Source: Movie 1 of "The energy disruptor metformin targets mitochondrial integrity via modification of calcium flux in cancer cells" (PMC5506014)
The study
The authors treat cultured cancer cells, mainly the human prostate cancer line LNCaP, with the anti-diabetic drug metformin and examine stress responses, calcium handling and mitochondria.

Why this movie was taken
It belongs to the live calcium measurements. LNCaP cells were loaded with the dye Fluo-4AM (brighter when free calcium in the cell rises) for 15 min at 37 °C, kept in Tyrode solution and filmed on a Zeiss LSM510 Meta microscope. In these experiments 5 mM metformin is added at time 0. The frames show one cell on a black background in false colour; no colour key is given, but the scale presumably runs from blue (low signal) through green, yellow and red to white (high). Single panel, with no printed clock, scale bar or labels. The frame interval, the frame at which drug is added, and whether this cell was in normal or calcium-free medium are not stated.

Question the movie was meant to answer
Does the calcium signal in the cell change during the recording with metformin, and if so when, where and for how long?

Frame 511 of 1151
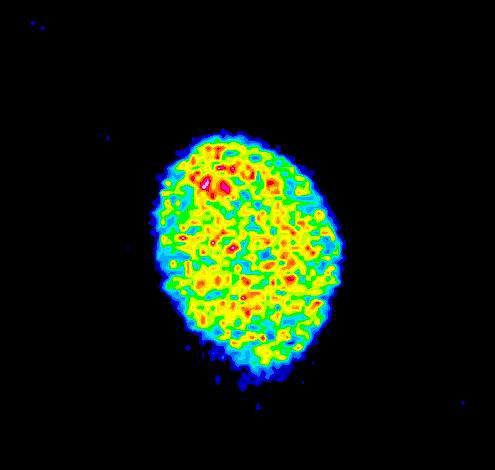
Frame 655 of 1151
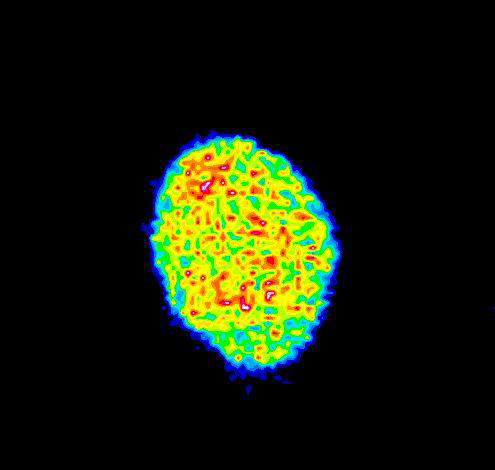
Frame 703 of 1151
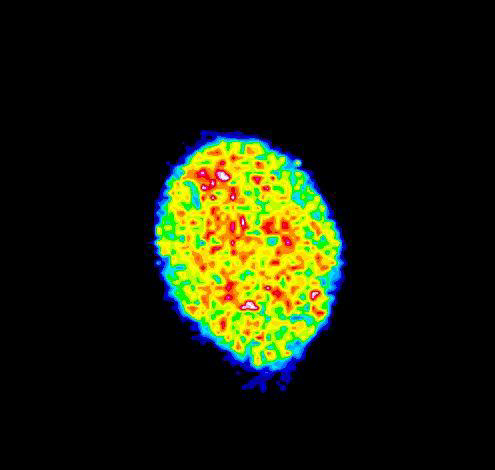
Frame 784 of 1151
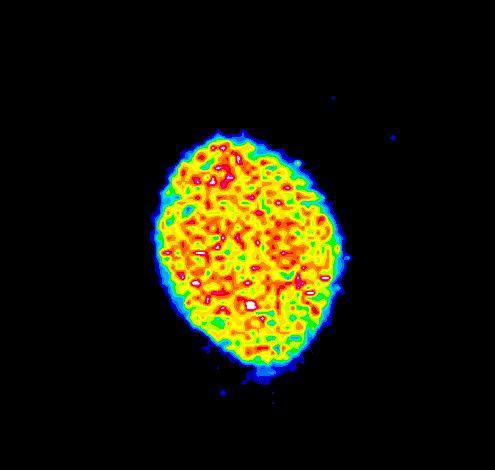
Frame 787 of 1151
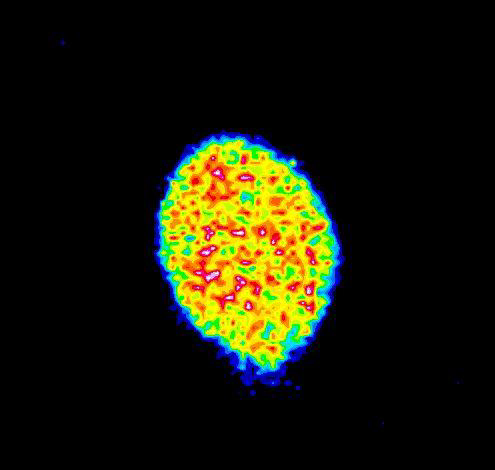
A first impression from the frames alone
Slow cell-wide rise that speeds up near frame 815 and levels off near 1100 without recovery. Frames: after the low near 380-400, Fluo-4 climbs with no front or starting site, passes its initial level near 703, steepens after about 815 and flattens at about 1100. The background and the tip fringe do not rise in parallel up to frame 910. Established: a maintained rise needs persistent entry or leak, or weaker clearance; metformin is known to inhibit complex I. Inference: acceleration followed by levelling could be a pump or store threshold being crossed and a new balance reached. Continuing dye de-esterification, or thickening as the cell rounds up, could contribute, though the cell also rounds during the earlier decline when signal falls, so rounding alone is a poor explanation.

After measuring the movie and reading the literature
Late calcium rise, already plotted by the paper
After a short early burst and a dip, the calcium-dye signal of one metformin-treated cancer cell climbs slowly throughout its interior, speeding up and later slowing gradually; the paper's own graph already shows this late rise for the average cell, and the claimed sharp speed-up and plateau are not established.

The tests that would decide the cause cannot be run here: there is one cell, one movie, and no vehicle, calcium-free, entry-block, inert-dye or ATP recording. What follows describes one cell.

The first reader saw a slow, cell-wide Fluo-4 rise that speeds up near frame 815 and levels near 1100. The rise is real. Relative to the opening frames the signal peaks at 1.29 (frame 79), dips to about 0.84 (frame 397), returns to 1.0 at frame 707 and ends at 1.36. All 24 of 24 interior tiles end above both the dip and the opening level. Background and tip fringe stay flat and no front is seen. Cell area changes about 3% while signal rises by half between frames 400 and 1000. Rounding is a poor cause, as the first reader said, because it accompanies both the fall and the rise.

The speed-up is gradual rather than a demonstrated break. Curves based on colour thresholds, which avoid palette distortion, accelerate from about 650 and ease after about 900. In the reader's favour, three-break fits place a break at 795-810 in 6 of 7 thresholds, and 20 of 24 tiles are steeper at 800-900 than before. Against, a smooth curve fits better in 7 of 7, and the excess slope is borderline at best (p 0.047-0.35).

Slowing is also real, but a plateau is not established. The final 62 frames are flat when fitted alone, and 17 of 24 tiles are flatter there; yet their mean lies on the earlier line extended, the stretch is only 5% of the file, and 7% of the cell is near white.

The source paper settles the main question. Fig. 1C plots burst, dip and late climb to about 1.75 by 1700 s, without plateau, for at least 30 cells. The movie is very probably one of these cells (inference). The text mentions only the burst and attributes the flux to the ER because 2-APB hampers it. A smaller, later rise remains with 2-APB. Fig. 5 and the supplement add no Fluo-4 trace.

Mechanism is untested. A real calcium increase is most likely (0.6, inference), but 2-APB also blocks store-operated entry (established), and continued dye activation or drift remains possible (0.3). For complex I, the nearest evidence conflicts: mitochondrial inhibitors did not raise resting calcium in pancreatic cancer cells, whereas fluoxetine, which lowers mitochondrial ATP, gives ER leak and sustained entry.

Verdict: a true late rise, already plotted by its authors; the break and plateau add little.

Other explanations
(1) Continued dye de-esterification or slow drift from handling, light or temperature in any cell: loading was only 15 min, no vehicle trace is shown, and a smaller late rise persists under 2-APB. Against: size and timing differ under 2-APB and signal falls first. 0.3 as main cause. 
(2) Rounding/thickening or focus: aspect ratio falls 1.55 to 1.39 while signal falls (frames 100-400) and 1.33 to 1.26 while it rises (700-1000); opposite signs, as the first reader noted. 0.08. 
(3) A threshold event (pump or store) near 815: a 795-810 break appears in 6 of 7 three-break fits and 20 of 24 tiles steepen, but a smooth curve fits better in 7 of 7. 0.1. 
(4) Complex I block starving calcium pumps: untested; ATP not measured. In glucose-fed pancreatic cancer cells mitochondrial inhibitors had no effect on resting calcium (PMC4598988). 0.2 as a contributor. 
(5) A new steady balance after 1100: last slope near zero, but too short, on the extrapolated line, and not in the Fig. 1C mean. 0.2.

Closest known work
Nearest: PMC5506014 (source, opened): same cell line, dye, drug and late rise. Left as new: only a possible slowing or plateau in one cell, not established. PMC5356874 (opened at passages): fluoxetine inhibits respiration and lowers mitochondrial ATP; its sustained cytosolic calcium rise needs external calcium, with ER leak then store-operated entry. Different drug and cells. PMC4598988 (opened at passages): glycolytic but not mitochondrial inhibitors raise resting calcium in pancreatic cancer cells, which argues against a simple complex I route. PMC3861649 (not opened, abstract opening only): glycolytic ATP fuels the calcium pump. PMC7460636 (not opened, abstract opening only): 2-APB derivatives as store-operated entry blockers.

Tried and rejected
Piecewise fits to the raw index (break positions depend on the statistic). Nine-threshold curves with two breaks miss 815, but with three breaks 6 of 7 tested thresholds include 795-810, so my earlier statement that none chooses it was too strong; a smooth quartic still fits better in 7 of 7. Block bootstrap of the 800-900 slope excess: p 0.047-0.35. Bootstrap of levelling against the quartic: uninformative about a plateau, since the quartic itself flattens. Tiles: 24 of 24 rise, 20 steepen, 17 flatten. Background and fringe boxes flat except one isolated background spike near frame 449. No repeated kept frames. Rounding versus signal by phase (opposite signs). Digitising Fig. 1C was not possible in the sandbox. Eight searches found no other metformin Fluo-4 time course; a limited search. Side note: the centre exceeds its surround at start and first peak (1.13, 1.15) but not in the late rise (0.99), possibly only shape change.

